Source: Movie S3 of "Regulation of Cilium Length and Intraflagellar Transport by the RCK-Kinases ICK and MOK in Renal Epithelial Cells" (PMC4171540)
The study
The authors work with cultured mouse kidney collecting duct cells (IMCD-3). They change the levels of ICK and MOK, measure cilium length, and use live imaging of fluorescently tagged proteins to study intraflagellar transport (IFT), the microtubule-based transport system of the cilium.

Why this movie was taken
It is part of the basic description of five tagged IFT-related proteins, each filmed in its own stable clonal cell line. Here the cell expresses GFP-BBS8, a GFP-tagged subunit of the BBSome, one of the IFT adaptor complexes. There is one panel and one channel, shown in grey: brighter means more GFP-BBS8. The view is a single cilium; no label in the frames says which end is the base and which the tip. The caption mentions no knockdown or drug. Spinning-disc microscope, 100x objective. The printed clock runs from 0.000 to 49.266, in seconds, over 120 frames (about 0.41 s apart on average). Scale bar 1 µm.

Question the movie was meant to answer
Where is GFP-BBS8 in the cilium, and does it move along it, and if so in which direction and how fast?

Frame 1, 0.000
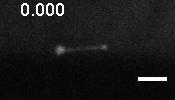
A kidney collecting duct cell carries a single primary cilium, a sensory projection built on nine microtubule doublets that grow from a basal body. The cilium cannot make its own proteins, so IFT trains bring material in. From other work, kinesin-2 drives the trains to the tip and dynein-2 brings them back. BBS8 is one of eight subunits of the BBSome, an adaptor that links membrane proteins such as signalling receptors to these trains, largely for removal from the cilium. GFP-BBS8 therefore reports where the adaptor gathers and, if foci shift along the shaft, whether it rides the trains.

At the start, GFP-BBS8 is concentrated at both ends of the cilium, about 1.5 µm apart by the scale bar, with a fainter, nearly continuous signal along the shaft between them. The larger, brighter pool is probably the base, where BBSomes would assemble and wait to enter; the smaller one is probably the tip, where trains are remodelled before returning. The frame does not prove this polarity. The weak haze on one side of the cilium is probably unassembled or cytosolic GFP-BBS8 in the cell body. The shaft signal could be moving trains too close to resolve or diffusing protein; one frame cannot tell.

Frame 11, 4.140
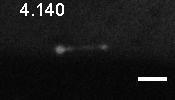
The cilium keeps its two GFP-BBS8 pools while the adaptor between them redistributes. Both end pools hold their positions and brightness over about 4 s, and the cilium does not change length. The presumed basal pool is therefore either anchored or exchanging protein with entry and exit nearly balanced; steady brightness cannot separate these.

Along the shaft, BBSomes are clustered rather than spread evenly. A focus about 0.35 µm short of the smaller pool, the brightest stretch of the shaft from the start, scarcely moves for 3 s and then weakens. By 4.140 a fainter patch lies nearer mid-shaft, about 0.9 µm from the larger pool. Part of the cluster may be starting toward that pool, but two positions do not make a track. GFP-BBS8 also strengthens just outside the larger pool, where cargo could be leaving or arriving. In IMCD3 cells, IFT88 was reported at about 0.4 µm/s outward and 0.6 µm/s inward (table in PMC4284812), so a train could cross this short shaft within the interval; no focus is seen moving that fast.

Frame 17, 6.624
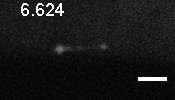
GFP-BBS8 gives the first hint of direction in this cilium: a faint focus shifts toward the larger pool. It lies about 0.9 µm from that pool's centre at 4.140, 0.84 µm at 5.0 s, 0.74 µm at 5.8 s and 0.64 µm at 6.624, gaining brightness as it goes, while the stretch beyond it dims. If the larger pool is the base, this is probably retrograde traffic, with BBSomes carried by dynein-2. The rate, near 0.1 µm/s, is slow for IFT in these cells, and the focus is only a few times stronger than the flicker, so slow drift of a cluster or fading and brightening neighbours remain possible.

The patch just outside the larger pool, about 0.3 µm from its centre, stays in place throughout. A moving train would have left, so BBSomes are probably pausing there, perhaps near the transition zone, the gate just above the basal body if this end is the base; successive trains through the same spot could look alike. Both end pools stay put and the cilium keeps its length.

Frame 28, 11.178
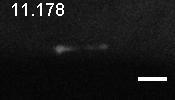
The inward-moving GFP-BBS8 focus reaches the zone beside the larger pool and fuses with the patch there. It pauses near 0.64 µm from that pool's centre until about 7.5 s, lies at 0.57 µm by 8.3 s and 0.53 µm by 9.1 s, then becomes a continuous extension of the pool that is over half again as bright by 10 to 11.178 s, while mid-shaft empties. Since 4.140 the average rate is about 0.08 µm/s. If the larger pool is the base, BBSomes were probably carried inward by dynein-2 and are queuing before exit. In mouse olfactory cilia, retrograde IFT averaged about 0.14 µm/s and ranged down to nearly stationary (PMC4284812), so this rate is slow but not excluded. The larger pool itself does not brighten, so entry into it is unproven.

A second focus grows from about 7.5 s, roughly 0.35 µm short of the smaller pool, is brightest near 9.5 s, and then fades and spreads inward. The smaller pool is weaker meanwhile and is drawn out toward the shaft by 11.178, so BBSomes may be leaving the presumed tip. Both end pools stay in place.

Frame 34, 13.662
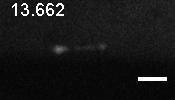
GFP-BBS8 clears from the shaft beside the larger pool, adding some support for movement toward that pool. The extension thins and shortens from its outer end over successive frames, reaching roughly 0.5 µm from the pool's centre at first and about 0.3 µm by 12.8 s, after which it barely changes. If this end is the base, BBSomes queued there were probably carried inward by dynein-2 and merged with the basal pool. The retreat, near 0.1 µm/s, is again slow for IFT and follows a fading edge rather than a distinct train. The pool does not clearly brighten, so outward dispersal, or a slight focus change, could also explain the loss.

Beyond a dim gap, the adaptor now forms a faint, nearly continuous line from mid-shaft to the smaller pool, which has become somewhat weaker. BBSomes may be leaving the presumed tip along the shaft, but no focus can be followed out of it. The two pools stay the same distance apart, so the cilium's length is unchanged.

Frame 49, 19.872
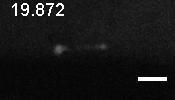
The smaller pool refills with GFP-BBS8: it brightens by close to half between about 13.7 and 16.2 s and then holds that level. BBSomes are therefore exchanged at the presumed tip rather than fixed there, although no focus is seen arriving along the shaft, so small or fast carriers, or a change of focus, could explain it.

In the shaft, a focus about 0.45 µm short of that pool is clear from 14 to 15 s and creeps inward, from about 1.09 to 0.98 µm from the larger pool by 16.6 s. A faint trail continues to about 0.7 µm near 19.5 s, which extrapolates to about 0.07 µm/s, but part of the signal also stays near 1.0 µm, so slow inward transport and a pausing cluster are both possible.

Beside the larger pool, a thin extension reappears around 16.6 s and shortens again; the pool itself keeps its brightness. BBSomes seem to pass repeatedly through this zone. From about 18.6 s GFP-BBS8 also builds up in the shaft beside the smaller pool. The two pools stay about 1.5 µm apart.

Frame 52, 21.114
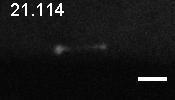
GFP-BBS8 accumulates in the shaft right beside the smaller pool, forming a focus about 0.25 µm inward of the pool's centre that changes little in position from 19.872 to 21.114. The pool keeps the higher brightness it had regained, so the new focus has not drained it visibly. If this end is the tip, BBSomes are probably collecting where trains are rebuilt for the return trip; trains arriving from the shaft could give the same picture.

The mid-shaft signal, centred about 1.0 µm from the larger pool, only weakens in place. It does not slide toward the smaller pool, so this gives no measure of outward transport.

At the other end, the short extension of the larger pool strengthens by about half and lengthens to roughly 0.4 µm. BBSomes are gathering again at the holding zone there, although no focus was followed into it, and the pool itself is unchanged.

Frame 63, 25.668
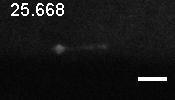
The smaller pool loses about a third of its GFP-BBS8 while the focus beside it moves away down the shaft, so BBSomes are probably leaving the presumed tip. The focus lies about 1.29 µm from the larger pool's centre at 21.114, 1.19 µm at 23.2 s, 1.12 µm around 24 to 25 s and 1.09 µm at 25.668, an inward shift near 0.05 µm/s that slows toward the end. The far half of the shaft brightens as the pool weakens, which fits transfer from one to the other. Bleaching is too slow to account for a loss of this size; a change of focus could contribute. If the smaller pool is the tip, dynein-2 is the likely motor, although nothing here reports the motor.

Beside the larger pool, a focus about 0.3 µm from its centre stays put until about 23.2 s and then fades without visibly shifting. This fits BBSomes pausing near the presumed transition zone and then dispersing or entering the pool. The larger pool dips slightly and recovers by 25.668, with no clear gain, so entry is unproven.

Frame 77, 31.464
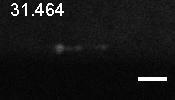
GFP-BBS8 gives the clearest directed movement so far: the focus that came away from the smaller pool continues toward the larger one. It lies about 1.0 µm from that pool's centre at 26.5 s, 0.85 µm around 28.2 s, 0.77 µm at 29.4 s and 0.63 µm by 30.6 to 31.464, where it is more compact and brighter. It can be followed from one frame to the next, so this is a moving cluster rather than a chance sequence of flickers.

The rate is about 0.08 µm/s here, and about 0.07 µm/s since the focus was next to the smaller pool near 21 s. It matches the inward shift at 4 to 9 s. If the larger pool is the base, this is retrograde traffic, probably BBSomes carried by dynein-2. The rate is slow for IFT in these cells but within the spread reported for mouse olfactory cilia (PMC4284812), so a slow or often pausing train fits; drift of a BBSome cluster off the motor is less likely over such a distance, but not excluded.

The stretch behind the focus is dim and the smaller pool stays weak, as expected if material left it. The focus has not reached the larger pool, so delivery is unproven. Both ends stay in place.

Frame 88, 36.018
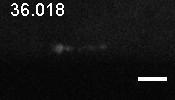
The inward-moving GFP-BBS8 cluster pauses and then moves to the zone just outside the larger pool. It stays about 0.6 µm from the pool's centre until 33.5 s, brightest near 32.3 s, and fades there by about 34.8 s. As it fades, the signal about 0.3 µm from the pool rises and becomes a compact focus by 35 to 36.018, with a dim stretch beyond it. If these are the same BBSomes, they covered 0.3 µm within about 1 to 2 s, 0.15 µm/s or more, probably retrograde on dynein-2 after a pause. The link rests on this timing, because the two patches overlap in a line during the change. The larger pool begins to recover from a dip near 32 s, but the neighbouring focus overlaps it.

The new focus occupies the spot used before 23.2 s, which strengthens the idea of a repeated holding point, perhaps near the transition zone.

A separate cluster appears in the far half of the shaft, about 1.0 µm from the larger pool, is strongest near 34 s and weakens by 36.018. Its centre shifts outward by less than 0.1 µm, so its direction is unclear. The smaller pool is at its weakest, about half its 21 s level even allowing for bleaching.

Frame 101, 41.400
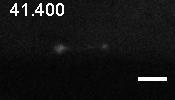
GFP-BBS8 outside the larger pool now merges with it, and the pool brightens, the best sign of delivery in this cilium. The compact focus 0.3 µm from the pool's centre loses its gap by 36.8 s and shrinks over the next 2 to 3 s to a slight bulge. Over the same time the pool itself gains about a tenth, peaking near 38.5 s, against steady bleaching. If this is the base, BBSomes carried inward, probably by dynein-2, have left the holding point and crossed toward the basal body. The gain is small and partly overlaps the focus, so some dispersal remains possible.

The smaller pool also recovers, by about a third from 36.018 to 41.400, just after the far-shaft cluster fades at 36 to 37 s. BBSomes may have been carried out to the presumed tip, but that cluster barely moved, and both pools brightening together could partly be a change of focus. Outward transport therefore remains undemonstrated.

The shaft otherwise empties, with only a faint trace left about 0.95 µm from the larger pool at 41.400. The adaptor persists at both ends while little is in transit.

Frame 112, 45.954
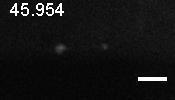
GFP-BBS8 is now almost confined to the two ends of the cilium, with hardly any detectable BBSome traffic between them. The last trace in the far half of the shaft, about 1.0 µm from the larger pool at 41.400 and 1.1 µm from 43 to 44.7 s, is lost by 45.954. That slight outward shift is close to the flicker, so I do not read a direction from it. The slight bulge on the larger pool's shaft side remains until about 44 s and then shrinks as the pool becomes rounder, which fits the last BBSomes there joining the presumed basal pool or dispersing; the pool shows no lasting gain.

Both pools stay about 1.5 µm apart, and allowing for bleaching the smaller one holds the level it had regained. The adaptor is therefore held at, or replaced at, each end even when little is in transit. Since the start, the surrounding haze has kept about three fifths of its brightness, but the far half of the shaft only about a seventh. The shaft has therefore lost far more GFP-BBS8 than bleaching explains. A train too faint to detect could still cross, so transport may be sparse rather than stopped.

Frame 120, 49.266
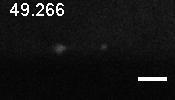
GFP-BBS8 stays parked at the two ends of the cilium, and no focus crosses the shaft or leaves either pool in these last 3.3 s. The pools remain about 1.5 µm apart and keep roughly their brightness. The faintest trace of adaptor appears at times along the shaft and on the larger pool's shaft side, but it is little stronger than the flicker, so I do not count it as a new train.

Over the whole movie, BBSomes persist at both ends, probably base and tip, and the pools fade only as fast as the surrounding haze, while the shaft loses three quarters or more of its GFP-BBS8. Bleaching therefore does not explain the emptying. Movement is directed: foci shift toward the larger pool at 4 to 9 s and, over almost the whole shaft, from 21 to 36 s, at about 0.06 to 0.1 µm/s. This is retrograde if that pool is the base. No outward focus was convincingly tracked, although the smaller pool twice regained GFP-BBS8, so carriers too small or fast to follow may supply it.

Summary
A kidney cell's cilium depends on IFT trains to move proteins along its microtubules. The BBSome, reported here by GFP-BBS8, links membrane cargo to those trains. From 0 to 49.266 s the adaptor stayed concentrated in two pools about 1.5 µm apart, probably base (larger) and tip (smaller). Clusters in the shaft between them moved mainly toward the larger pool. One went from about 0.9 to 0.5 µm from it between 4 and 9 s and fused with the patch beside it. Another formed beside the smaller pool by 21 s, crossed to 0.6 µm by 32 s, and was followed by a compact focus 0.3 µm from the larger pool at 35 to 36 s, which merged with that pool by about 39 s as it brightened slightly. The smaller pool lost GFP-BBS8 as the second cluster left and recovered from 36 s. By 46 s the shaft was almost empty, while both pools had faded no more than the surrounding haze. BBSomes are therefore exchanged at both ends, with sparse, mostly one-way visible traffic between.

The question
The movie answers much of this. Location is clear: GFP-BBS8 occupies both ends throughout, with a weaker, variable shaft population (compare 0.000, 36.018 and 49.266). It does move along the cilium. Visible foci shift toward the larger pool at about 0.06 to 0.1 µm/s, best seen from 21 to 32 s (about 0.07 µm/s) and perhaps 0.15 µm/s or more near 34 to 35 s. Read along the shaft in all frames, movement toward the larger pool is clearly favoured over the reverse. This is retrograde if that pool is the base, which no marker confirms. The companion IFT20-GFP cilium shows a similar slow drift of foci toward its larger pool. Outward transport was not tracked; refilling of the smaller pool at 14 to 16 s and after 36 s hints at it. One cilium with few foci gives no reliable mean rate.

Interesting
First, clusters repeatedly gathered about 0.3 µm from the larger pool (4 to 6 s, 10 to 11 s, 22 to 23 s, 35 to 36 s), twice just after an inward focus approached. BBSomes may wait near the transition zone, which they help membrane receptors to cross (PMC7311171). Confidence is moderate for the recurrence, low for the cause. Co-imaging with a transition-zone marker such as CEP290 would test it.

Second, the shaft kept only about a seventh to a quarter of its GFP-BBS8 while the pools and haze kept nearly three fifths. Fewer BBSomes were in transit late in the movie, beyond what bleaching explains; a slight focus change along the shaft could contribute. Confidence is moderate that the loss is real, low on its cause. Photobleaching each pool and the shaft separately, then measuring recovery, would test whether entry had slowed.

Third, the inward movement is slower than reported for IFT88 in IMCD3 cells (about 0.6 µm/s) but nearer that of BBS4 in mouse olfactory cilia (about 0.17 µm/s; both in PMC4284812). BBSomes may ride slow, pausing trains, or clusters may detach and drift. Confidence is moderate for the speed, low for the mechanism. Faster two-colour imaging with an IFT-B protein and a base marker, plus acute dynein-2 inhibition, would test it.

